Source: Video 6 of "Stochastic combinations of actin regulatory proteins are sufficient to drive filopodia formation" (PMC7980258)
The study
The authors image fluorescently tagged actin regulators in filopodia of living Drosophila embryos, in three tissues (leading-edge epidermis in dorsal closure, tracheal cells, myotubes). They also use a cell-free system of filopodia-like structures and mathematical modelling to ask how the regulators work together.

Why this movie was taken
It is the myotube example for Scar/WAVE, an activator of the Arp2/3 complex. The embryo is at stage 15; the text describes imaging lateral transverse myotubes as they target their attachment sites. Scar/WAVE is tagged with mNeonGreen at its own gene (cyan), so it is not limited to muscle. mef2-Gal4 drives the membrane marker CAAX-Cherry in the myotubes (magenta). No other treatment is mentioned. Single panel; each frame is a maximum-intensity projection of a laser scanning confocal z-stack. Frames are 15 s apart; the file has 40 frames and no printed clock. Scale bar 10 µm.

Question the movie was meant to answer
Where is Scar/WAVE in the filopodia of myotubes, and how does its signal at the tips behave over time and from one filopodium to another?

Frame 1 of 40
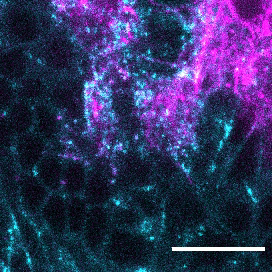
Lateral transverse myotubes are growing their ends toward tendon-cell attachment sites, and at stage 15 they explore the surrounding tissue with lamellar sheets and filopodia. From other work, LT myotube filopodia are active at stage 15 and are suppressed as attachments form (PMC6127725). Also from other work, Rac activates Scar/WAVE, within its regulatory complex, at the membrane; Scar then switches on Arp2/3, which nucleates branched actin. Filopodia contain mostly unbranched, bundled actin that elongates at the tip, usually with help from Ena/VASP or formins, so Scar's role at filopodial tips is less obvious. The movie asks whether Scar is there, how long it stays and whether tips differ.

The myotubes are already spread and exploratory. CAAX-Cherry outlines a strongly labelled body and fainter, broad, irregular front lobes with a few thin processes. Scar is patchy: it lines the first lobe's free margin and forms dense clusters on the middle lobe, probably marking sites of Arp2/3-driven protrusion. A process about 3 µm long leaves the middle lobe with Scar puncta along its shaft but little at its far end. A beaded process of similar length ahead of the first lobe has a discrete Scar spot at its end. A thin Cherry-marked thread crossing the rounded, unlabelled cell between the lobes and the main body carries only a few Scar puncta. Tips may therefore differ, though one projected frame cannot show turnover or exclude Scar in overlying cells. Scar also marks streaks and spots in tissue lacking CAAX-Cherry, as expected from endogenous tagging, so only signal moving with a labelled filopodium can be confidently assigned to the myotube.

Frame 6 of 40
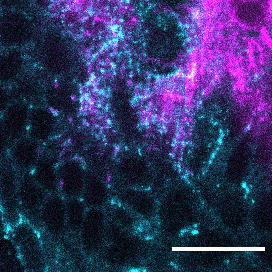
Over these 75 s the myotubes remodel their fronts rather than advancing as a whole, and Scar redistributes as they do so. The lobe whose free margin was lined with Scar loses that continuous line. Scar becomes scattered patches across it while its distal part thins. Its side edge hardly moves relative to neighbouring cells, because lobe and cells drift together. This fits Rac-Scar activity that is repeatedly assembled and lost at the membrane, although ruffling of the sheet could look similar in projection.

The neighbouring middle lobe draws back along part of its front but keeps a tapered, Scar-rich extension leading into the process noted earlier. That process shortens by roughly half a micrometre or more within 30–45 s, then regrows to about its original length as Scar, at first some 1 µm short of the tip, comes close to its end. Ahead of the first lobe, the beaded process persists: its end spot of Scar dims and recovers while moving forward by about 0.4 µm, just beyond a Scar-poor Cherry bead. Isolated Cherry puncta beside the first lobe, some with Scar, are probably pieces of dim filopodia. The adjacent Scar streak also lengthens without CAAX-Cherry, so it probably belongs to non-muscle cells.

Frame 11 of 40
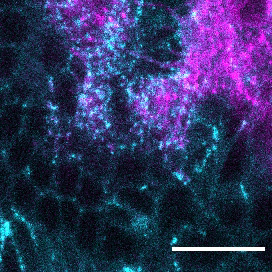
The myotubes continue to remodel locally, and their processes now behave differently from one another. The tapered extension of the middle lobe draws back and fades, while Scar that had been spread along its process gathers into a bright cluster about 2 µm long near the far end, still overlapping CAAX-Cherry. Its position barely moves, so Scar enrichment here does not accompany visible extension. It may be held on a persisting distal membrane, with the connecting shaft now too thin or dim to detect.

The beaded process ahead of the first lobe first advances and then vanishes. Over about 45 s its end spot of Scar brightens and moves outward by roughly 0.7 µm, just ahead of a Scar-poor Cherry bead that follows it. Faint Cherry under the spot supports its place at the filopodial tip. In the last 15 s the Cherry bead disappears and the Scar spot fades, leaving a stub at the lobe and about 4 µm less visible length. The beads are not seen travelling back, so this was either fast retraction or thinning below detection. Beside the first lobe, the scattered puncta become a row of Scar spots with weak Cherry, supporting the idea of dim filopodia or a thin sheet edge there. A short process beside the main body keeps a co-labelled spot throughout. Scar occupancy therefore differs between processes and changes within tens of seconds, but these few cases do not show that Scar drives growth.

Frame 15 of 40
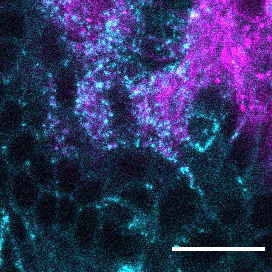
The middle lobe reconnects visibly with its distal process and pushes outward again. First a Cherry-marked link reappears, then the lobe tapers into it. This supports the earlier guess that the Scar-rich distal cluster sat on persisting membrane with a dim shaft. The cluster stays almost in place through most of this minute, then in the last 15 s Scar spreads into a beaded line reaching about 2 µm farther. Cherry follows clearly for the first half micrometre to a micrometre and is weak beyond. Tip extension is therefore likely, but the farthest beads could lie on dim membrane or on a neighbour's border. Scar was thus enriched during both a pause and this apparent extension, so its presence alone does not set growth.

The process beside the main body lengthens by roughly 1.5 µm over about a minute, and its Scar goes with it. The compact spot near its base spreads into beads along the shaft, and by the end Scar is concentrated close to the tip. Scar delivery or activation therefore tracks the advancing end here, although the movie cannot say which leads. The nearby Cherry-negative streak now curves around a rounded profile, strengthening its assignment to a non-muscle cell's border.

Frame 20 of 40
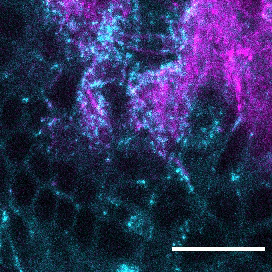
The middle lobe's process now pauses instead of continuing to extend. It straightens within the first 15 s and then holds its visible end almost still, about 1 µm short of the farthest Scar bead seen earlier, so that reach was either brief or Scar spreading on dim membrane. CAAX-Cherry now marks a continuous shaft while Scar stays enriched along the distal 2 µm or so, even as the lobe thins back behind it. Persistent Scar thus again fails to predict growth. The process beside the main body withdraws by about 1 µm yet keeps its Scar, so Scar also remains during shortening.

The first lobe narrows and a gap opens within it. Scar lines its edges, and a Cherry-rich streak, probably a membrane fold, appears late. Along the middle lobe's upper margin Scar gathers into a band, suggesting locally renewed Arp2/3 activation. The Cherry-negative ring breaks up over about 45 s, through Scar loss from that cell's border or movement out of the imaged depth.

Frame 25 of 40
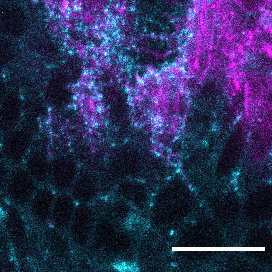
The middle lobe's process gains a little length and then holds it. Within the first 30 s its Cherry-marked tip moves about half a micrometre farther out relative to the surrounding cells, and it stays there to the end of the interval. A faint line of Scar beads runs up to 3 µm beyond this tip for 30–45 s. It carries no detectable Cherry, and a Cherry-negative Scar line ran close to the same path in the first minute or so, so it is more likely a neighbouring cell's border than a longer filopodium. Meanwhile the sheet behind fills forward along the process. Scar, previously spread over the distal shaft, is now reduced to a bead where the sheet meets the shaft and a weaker one near the tip. Branched actin may therefore be widening the base while the tip keeps its position.

Beside the first lobe, the row of spots resolves into a line about 5 µm long carrying both Scar and Cherry, strengthening its assignment to a filopodium or thin sheet edge. The first lobe rounds up with Scar around its rim, which later breaks into patches. The main body's process keeps its Scar spot without advancing.

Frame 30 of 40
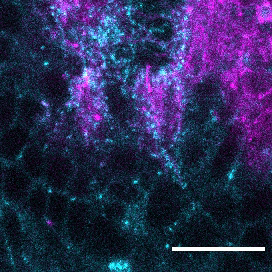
The middle lobe gives up ground while its process stays out. The sheet that had filled forward along the shaft withdraws by roughly 2 µm, exposing the process and, for a time, a second shorter prong beside it. Scar brightens to a compact spot at the tip in the first 15 s. When that spot disappears in the next frame, the tip steps back by about half a micrometre and then barely moves relative to surrounding cells. Scar remains along the exposed shaft as a beaded line with weak Cherry. Loss of tip Scar thus coincides with one small retraction, while shaft Scar persists without net growth; the base widening suggested earlier was temporary.

Inside this lobe, a Cherry-rich streak forms near the front and shifts rearward by about 3 µm or more in a minute, ending with its point protruding slightly past the margin that faces the rounded unlabelled cell. It could be a membrane fold carried back by actin flow, but the protruding end also allows a thin Scar-poor process crossing the sheet, or separate structures in successive frames. A Cherry spot in the first lobe hardly moves.

The line beside the first lobe breaks up, leaving a short co-labelled remnant and suggesting retraction or loss of thin membrane. The main body's long-lasting Scar spot persists nearly in place, then fades over the last 15–30 s, so occupancy there can outlast several pauses and still end.

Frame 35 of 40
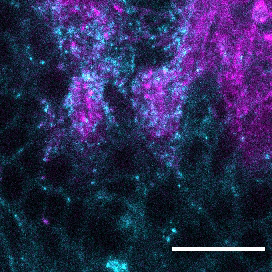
The middle lobe now shifts from feeding one prominent process to a broader, blunter sheet, while Scar on the process thins out. Over about 30–45 s the beaded line breaks into a few Scar spots, although a thin Cherry shaft remains visible until near the end. Its tip draws back by about half a micrometre. The farthest Scar spot stays near the former tip, beyond clear Cherry, so it is either left on membrane too thin to see or belongs to the cell alongside. Scar instead scatters through the sheet, consistent with Arp2/3 activation at many small sites. The Cherry-rich streak stops at the sheet's rear, its point still protruding past the margin, and breaks into patches in the last 30 s. A fold that flattens or a thin process that collapses would both fit. The Cherry-marked thread across the neighbouring rounded cell, present with little Scar since the start, is no longer detected by mid-interval, so a long thin process can last for minutes without sustained Scar enrichment.

In the first lobe, the Cherry spot elongates into a streak and a co-labelled point at the front briefly brightens, then fades as the front blunts. Beside it, the broken line returns within 15–30 s as co-labelled spots spanning about 6 µm, so its earlier breakup was probably dimming of persistent membrane, at least in part. A Scar streak ahead of the main body fades, but without clear Cherry it cannot be assigned to the myotube.

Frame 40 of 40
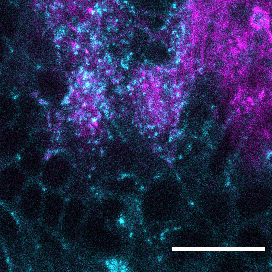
The myotubes end the movie still exploring, with no net advance. The middle lobe's long-lived process finally withdraws: within about 45 s its Cherry-marked tip pulls back by 1.5–2 µm, leaving a short tapered extension. Scar sits at the front of this extension through the withdrawal and fades from its end only in the last frame. The Scar spots and thin line left beyond it lack Cherry and outline the rounded cell alongside, so they are probably that cell's border. The withdrawal follows the thinning of Scar along the process, but one case cannot show that Scar loss caused it.

In the first lobe the Cherry-rich streak sharpens to about 3 µm over 30–45 s, then breaks up, which fits a transient membrane fold. A thin co-labelled process appears in the gap between the lobes, carries a bright Cherry spot for one frame, and then is lost as the gap fills with Scar-rich, Cherry-weak patches, probably a thin sheet spreading between them. Beside the first lobe, the spots form a thin line again, and a separate co-labelled end gains a Scar arc curving over a rounded neighbour; myotube membrane may follow that cell, although its border could supply the Cherry-weak Scar. Farther ahead, Cherry-negative arcs are probably neighbours' borders.

Across the movie, Scar at tips is intermittent and differs between filopodia. It accompanies extension, pauses and withdrawal, so its presence alone does not set growth, although the clearest extensions were Scar-rich.

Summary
Lateral transverse myotubes search for attachment sites with thin lamellar lobes and filopodia. From other work, Rac recruits and activates Scar, which switches on Arp2/3 to build branched actin; filopodial bundles usually elongate by other tip factors. Over about 9 min 45 s the myotubes kept remodelling without net advance, while muscle and surrounding cells drifted together by up to about 2 µm. Scar left one lobe's continuous margin by 75 s and thereafter shifted among patches, rims and bands. A process ahead of the first lobe advanced by about 1 µm with a Scar spot at its tip, then vanished at 150 s. The middle lobe's process carried shaft Scar at 0 s and a distal Scar cluster at 150 s, when its shaft was barely detectable. Measured against neighbouring cells, its tip paused, extended by about 1 µm around 210–225 s, gained about half a micrometre more by 315 s and held to 375 s. It then stepped back as a bright tip spot of Scar vanished (390 s). Its sheet withdrew by 435 s, Scar thinned along the shaft, and the process pulled back by 1.5–2 µm between about 510 and 555 s. The main body's process lengthened with Scar moving to near its tip (150–210 s), shortened with Scar still present, stalled, and lost its spot near 435 s.

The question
The movie answers partly. Scar occurs in myotube filopodia as tip or near-tip spots, distal clusters and beads along the shaft, so it is not confined to tips. Tip signal comes and goes over tens of seconds, and filopodia differ: the first lobe's process has a travelling tip spot (frames 1–10), the middle process has a persistent but shifting distal pool (frames 5–20), the main body's process keeps a spot for minutes (frames 6–29), and a Cherry-marked thread lasts for minutes with little Scar. Scar accompanies extension, pause and shortening, so its presence alone does not set growth. The clearest extensions were nevertheless Scar-rich. In the middle process more distal Scar tended to precede tip gain over the next 30–60 s (rank correlation roughly 0.3–0.7), and its withdrawal followed Scar thinning. This is one autocorrelated filopodium and no test of cause. Few filopodia, faint CAAX-Cherry, neighbours that also carry tagged Scar, and projection prevent firm tip assignment or statistics.

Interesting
1. Cherry-rich streaks form within lobes and then break up; the middle lobe's moved rearward by about 3 µm or more in a minute and protruded slightly past the lobe's margin (frame 30). They could be membrane folds carried by actin flow, or thin Scar-poor processes crossing the sheet. Moderate confidence in the motion, low in the mechanism. Test: faster volumetric imaging with an actin marker, plus acute Arp2/3 inhibition.

2. The middle lobe's sheet filled forward along its process (frame 25), then withdrew and left the process out (frame 30). Filopodia may act as temporary tracks for Scar-driven sheets, with base and tip regulated separately. Moderate to low confidence, from one case. Test: correlate base width, base Scar and tip position across many filopodia, with and without muscle-specific Scar knockdown.

3. A co-labelled end beside the first lobe gains a Scar arc over a rounded neighbour (frame 40), suggesting contact may localise Scar or guide membrane. Low confidence, because the neighbour could supply the Scar. Test: muscle-only tagged Scar with a neighbour membrane marker.

